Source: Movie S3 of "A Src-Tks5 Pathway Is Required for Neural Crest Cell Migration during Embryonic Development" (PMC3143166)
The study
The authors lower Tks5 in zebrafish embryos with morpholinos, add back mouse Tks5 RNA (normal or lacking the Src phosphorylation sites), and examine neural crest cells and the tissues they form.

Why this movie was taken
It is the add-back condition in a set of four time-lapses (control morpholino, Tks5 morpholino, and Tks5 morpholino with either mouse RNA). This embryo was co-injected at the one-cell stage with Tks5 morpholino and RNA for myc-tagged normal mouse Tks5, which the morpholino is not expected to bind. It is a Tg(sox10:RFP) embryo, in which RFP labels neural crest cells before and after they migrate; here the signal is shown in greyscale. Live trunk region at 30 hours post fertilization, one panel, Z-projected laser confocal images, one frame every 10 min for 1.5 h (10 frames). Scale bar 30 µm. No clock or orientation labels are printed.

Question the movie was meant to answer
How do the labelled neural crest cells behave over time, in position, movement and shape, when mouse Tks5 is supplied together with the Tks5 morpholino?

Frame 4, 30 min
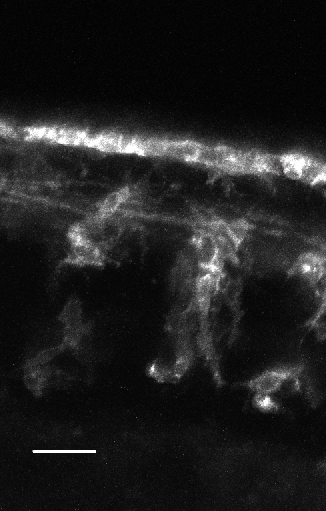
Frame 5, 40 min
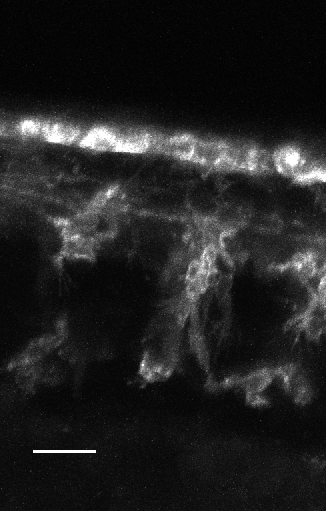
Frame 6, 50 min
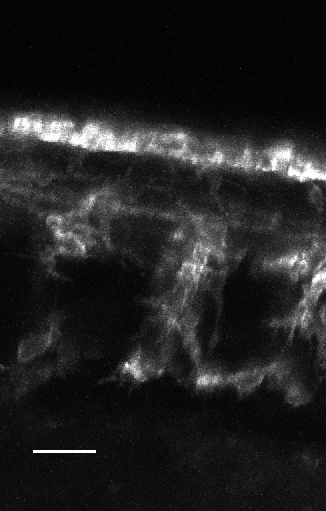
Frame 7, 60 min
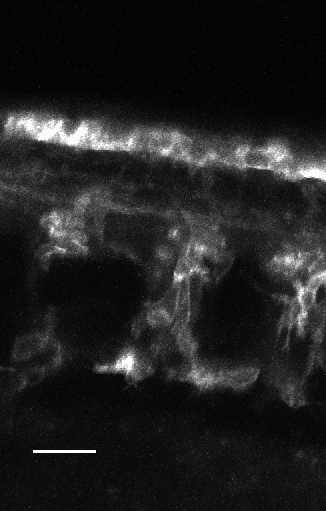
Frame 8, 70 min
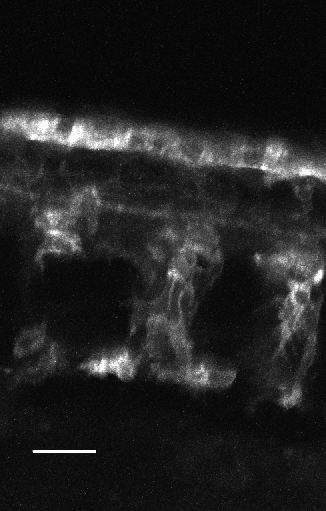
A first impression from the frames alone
A crest cell appears to leave its own stream and join the next one after prolonged contact. Seen: a ringed body in the neighbouring stream sends a process to the pointed prong by 40 min and the bridge persists at 50 min. By 60 min a dark gap opens behind that body, not at the contact. Its blunt rear then moves about 20 µm to the middle stream by 80 min and nearly stops by 90 min, when the combined foot puts out spikes. Known: trunk crest normally stays in segmental streams, and protrusions are reported to collapse on contact. Inference: here contact was followed by rear release and translocation, so an individual cell may exchange streams once it is ventral. The rear closes over 20 to 30 min, which suits active contraction better than elastic recoil. In projection, the segment could instead belong to the prong's own cell.

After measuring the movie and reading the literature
A ventral crest cell may switch streams
At the bottom of the zebrafish trunk, one migrating neural crest cell seems to bridge to the neighbouring column of cells, let go on the other side and draw itself across within about 50 minutes, and one similar event is visible in the paper's control embryo, but no nuclear label proves that a whole cell moved.

The decisive test, a nucleus followed across in 3D, cannot be run on a single-channel projection. A substitute, following the dim hollow inside the ringed body, gave a plausible path but scores below unrelated hollows in the mid-stream. Cell identity is therefore inferred.

What is seen is solid for one event. After correcting 53 px of drift, with flanking streams steady to under a pixel per frame, a ringed ventral body approaches from the right, sends a process to the middle stream's prong by 30-40 min and forms a bridge at 40-50 min. At 60 min a gap opens behind the body, not at the contact. The rear then moves 20.5 µm by 80 min and 23 µm by 90 min; how much falls in the first ten minutes depends on threshold (9 or 18 µm). Signal leaves the segment (64k to 4.6k) and rises in the foot (62k to 98k), so material moved rather than faded.

Position favours a whole cell: the ringed body lies where the moving segment lies next, and none is left behind. But a withdrawn process of the prong's cell, or two cells parting, remains possible. I put stream exchange at about 60%.

The control movie holds one comparable event: a cell on an elbow of the middle stream reaches sideways, meets the neighbour at frames 6-7, loses its stalk at frame 8 and stays with the neighbour. My attempt to measure its trailing edge failed, so this rests on images. By eye that is two candidates among about four fully visible stream pairs, in two embryos. Morphant and Tks5FF streams never reach this level, so dependence on Tks5 is untested. Contraction versus recoil, and permanence, are also untested.

The paper does not report it. It uses this condition for mean velocity in Figure 3E. Figure 3D, apparently the control movie reversed, shows the ventral cell at 0-60 min and not at 100 min, without comment.

The nearest opened paper, PMC9129880, reports crest cells joining adjacent chains when Notch inhibition stalls them dorsally. Chick sympathetic precursors are, from memory, known to mix between segments. What remains is the ventral level, the unperturbed and rescued setting, and the contact-then-release order: a new case of a known kind that needs nuclear tracking.

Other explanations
1. The segment is a process of the prong's own cell laid along the ringed cell and then withdrawn (about 22%). For: bright spot grows at the prong end by frame 6; signal conservation fits equally; hollow test does not exclude it. Against: the prong is only a thin point at frame 4, the segment is body-tall (10-12 µm) and no ringed body is left behind. 
2. Two touching cells part, or a division ends at the gap (about 12%). For: a second body at x 330-340 from frame 5; a bright lobe under the ringed body at frames 4-5 vanishes by frame 7. Against: no rounded mitotic figure in the sampled frames; even so the left partner ends in the neighbour's foot. 
3. Left- and right-side streams overlapping in projection (about 5%): not excluded. 
4. Drift, focus, bleaching (about 1%): excluded as the main cause by registration and signal bookkeeping. 
An effect special to added mouse Tks5 is not needed, as one control event looks alike, but two embryos cannot exclude a change in frequency.

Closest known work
Nearest opened: PMC9129880. Under Notch inhibition, zebrafish trunk crest cells stalled at the neural tube/notochord boundary move anteriorly or posteriorly, cross the somite boundary and in some cases join adjacent chains. Same: species, joining the adjacent chain. Left as new: a ventral level, control and rescued embryos, and the order contact, bridge, rear release, transfer (1 event each). 
PMC4893160 (opened): trunk crest move as single-cell chains with fixed leaders and sustained dynamic contacts; cites Jesuthasan 1996 for protrusion collapse on contact. No chain exchange in passages read. 
PMC9214262 (opened): the leader's distal daughter settles by the dorsal aorta and forms the sympathetic ganglion clonally; segmental mixing not addressed in passages read. 
PMC3548841 (opened): ectopic entry into somites in lh3 mutants; wild-type mid-segmental. Entry, not ventral exchange. 
PMC4586040 (opened) lists Kasemeier-Kulesa 2005 and the Eph/ephrin-N-cadherin paper; that these report chick sympathetic precursors mixing between segments is from memory, not read. If so, the general idea is known in chick. 
PMC4233049 (opened) and PMC2818709 (opened): no matching passage.

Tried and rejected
Drift, duplicates, saturation and bleaching as causes. Hollow tracking as a stand-in for a nuclear track: inconclusive, scores below mid-stream background. Automatic trailing edge in control: failed because dim gaps stop it, so no control speed is claimed. Morphant and Tks5FF movies as negative controls: rejected, streams end too dorsal. Searches for a prior description in normal zebrafish returned none, but covered only titles and abstracts.

